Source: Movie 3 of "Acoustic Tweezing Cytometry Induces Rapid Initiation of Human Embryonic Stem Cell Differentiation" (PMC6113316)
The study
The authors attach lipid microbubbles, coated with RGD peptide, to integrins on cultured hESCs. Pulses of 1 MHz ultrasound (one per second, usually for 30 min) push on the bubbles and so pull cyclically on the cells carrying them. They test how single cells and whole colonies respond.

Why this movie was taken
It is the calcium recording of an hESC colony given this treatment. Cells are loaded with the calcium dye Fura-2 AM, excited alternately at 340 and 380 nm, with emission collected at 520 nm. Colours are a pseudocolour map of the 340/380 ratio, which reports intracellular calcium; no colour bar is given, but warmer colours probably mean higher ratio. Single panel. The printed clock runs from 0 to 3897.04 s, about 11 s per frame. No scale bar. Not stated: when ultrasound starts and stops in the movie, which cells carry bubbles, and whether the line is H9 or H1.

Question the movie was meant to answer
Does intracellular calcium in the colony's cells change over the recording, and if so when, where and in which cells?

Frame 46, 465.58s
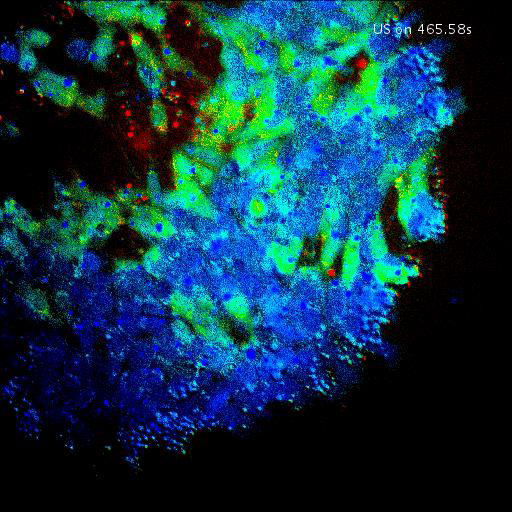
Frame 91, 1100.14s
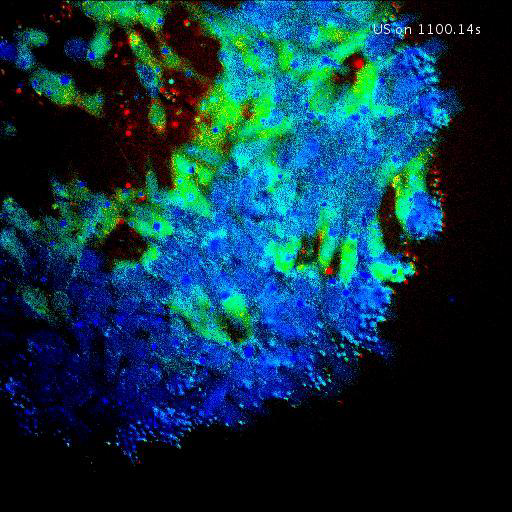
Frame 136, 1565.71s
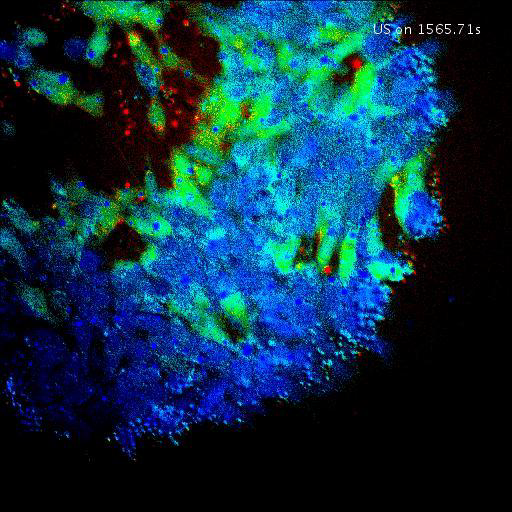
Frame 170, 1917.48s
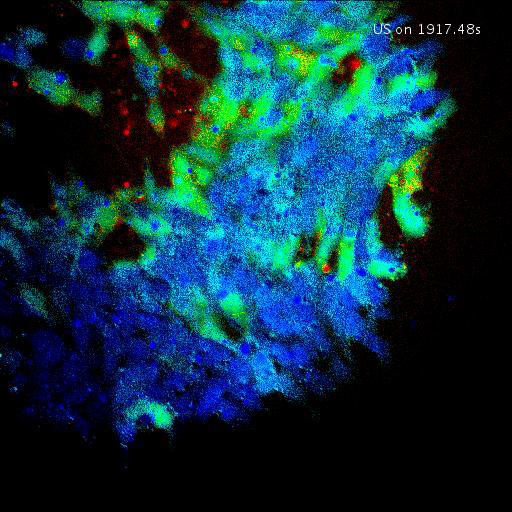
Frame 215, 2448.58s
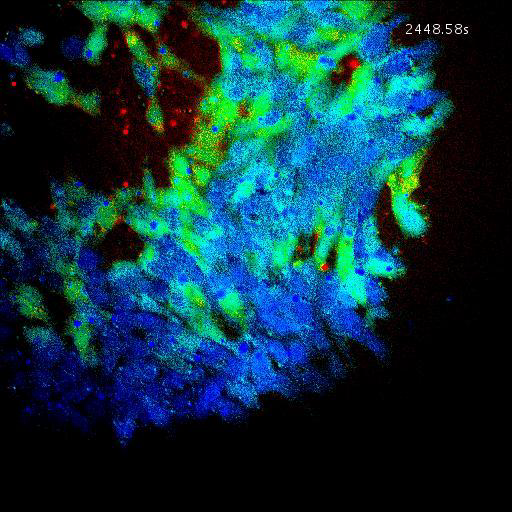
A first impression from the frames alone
The bead-like fringe stays put for over 20 minutes, then leaves nearly all together. Seen: clusters hold along the margin until about 1630 s, are displaced outward by 1731 s and are essentially gone by 1835 s, while pulses are still labelled on. Inference: if they are RGD bubbles, independent bond failure would give gradual loss. Collective loss suggests cooperative failure of integrin bonds, bubbles merging or clustering under repeated acoustic force, or a flow event. It would also mean the margin cells carry little bubble load for the last minutes of treatment, which changes what later calcium rises can be attributed to.

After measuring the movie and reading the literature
Bubbles leave colony edge late in ultrasound treatment
In one stem-cell colony, the bubbles used to pull on the edge cells creep from the start of ultrasound and are then lost from most of the edge, group by group over about five minutes; the loss starts when the published protocol would have stepped to its highest pressure, although the pressure in this movie is not recorded.

What cannot be tested comes first. The movie carries no pressure readout, there is no control movie, only one colony was recorded, and Fig S3 was not supplied. The cause of the bubble loss is therefore inferred.

The margin beads are very probably the RGD microbubbles: the paper places 88.5% at the periphery, its Movie 2 shows similar clusters, and they start creeping when ultrasound starts. The label runs from 300 to 2093 s.

The loss is real, but the first reader described it too simply. Beads do not stay put: within five minutes their pattern similarity falls from 0.91 to 0.45, against 0.93 to 0.80 inside. Their total is roughly level, 284 before ultrasound and 263-270 up to about 1500 s, then falls to about 100 by 1783 s. Eight of 11 margin sectors lose more than half and one about 45%; two lose little, and two, one of them a low-loss sector, thin steadily from early on. Half-loss is spread over frames 145-154 in the nine fine sectors that could be timed, of 16. Groups are seen outside the edge at two sites. This is staged loss, not one event.

A focus change at frames 155-156 exaggerates the final drop. Most loss is earlier, and interior spots recover while margin beads do not.

The published ramp is 0.03, 0.04 and 0.05 MPa for ten minutes each. If used here, the last step falls at about 1500 s. A hinge fit without that schedule gives 1500 s; a free break gives 1535 s. I favour pressure-triggered detachment at about 60%. Against it, the steepest loss lags by over three minutes, the 900 s step did nothing, and the count briefly recovers at frames 146-148. Fatigue or a disturbance could contribute. Cooperative bond failure is untested.

Calcium: about 17% of margin pixels rose between frames 110-128 and 170-180, against 3-4% inside. Onset falls at frames 140-157 in 7 of 9 sectors, but precedes half-loss in 6 of 8, and bubble-free margin rose equally. So the rise shares these minutes; detachment is not shown to cause it. What does stand is that later rises occur with most margin beads gone.

The nearest paper, PMC10590420, describes creep, gas leakage and bubble-bubble forces but displacement 'without bubble detachment'. What is left as new is late, group-wise loss in this one colony. Figures 1-3 were viewed; the passages read do not report it.

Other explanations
As main cause (several may contribute):
Bond fatigue with time, the 1500 s match being chance, ~20%. For: 2 of 11 sectors thin from early on, steepest loss lags the step. Against: total count flat for ~10 min before 1500 s. Not excludable with one colony.
Bulk flow or stage disturbance, ~10%. For: focus change at 155-156 falls inside the loss. Against: staged order, no registration jump, earlier onset.
Gas loss or merging in place, ~5% as main cause, likely contributing. For: the ATC group reports shrinkage; some beads clump first. Against: groups seen outside the edge at 2 sites.
Margin-cell retraction, ~5%. For: outlines change, and calcium onset precedes half-loss in 6 of 8 sectors. Not tested further.
Focus alone, <1%: most loss precedes it and focus recovery does not restore the beads.
Steady loss from ultrasound onset is not supported for the whole margin, but fits 2 of 11 sectors.

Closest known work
Nearest: PMC10590420 (2023, hPSC ATC, opened). Same: RGD bubbles on pluripotent stem cells, residual creep, gas leakage, secondary Bjerknes force, similar ramp (0.035/0.045/0.055 MPa). It says displacement occurs 'without bubble detachment'. Left as new: in one densely loaded colony margin, net loss late in a 30 min run, its group-wise course and its timing near the expected last step.
PMC6450871 (macrophage ATC, opened): also 'without detachment'; no long-run bead count in the passages read.
PMC13139967 (opened): clustering, coalescence and calcium in endothelium, more movement at higher pressure; differs in flow, 0.25-0.5 MPa and seconds; its 'detachment' is of cells.
PMC8878664 (opened): bound-bubble dissociation under shear flow.
PMC8780975 (opened): bound bubbles driven by radiation force perforate cells; keyword read returned no detachment passage.
Searches cover titles and abstracts of open papers only; the original ATC papers were not reachable.

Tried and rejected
Detachment as the trigger of calcium: came out against. Onset precedes half-loss in 6 of 8 sectors (1-5 frames), follows in 2 of 8, and 1 of 9 has none; Spearman 0.24, p=0.57.
Bubble-specific calcium rise: came out against; bubble-bearing and bubble-free margin pixels both 17%.
Per-spot step fitting: false peak at frame 156 from the focus change; replaced by margin counts with an interior control.
Block-wise calcium events: baseline too noisy, and events also occur before ultrasound, at the 61-70 gap and after it ends.
Automatic reading of the label failed; read by eye.
Fine sectors: 7 of 16 skipped as too sparse or losing too little.

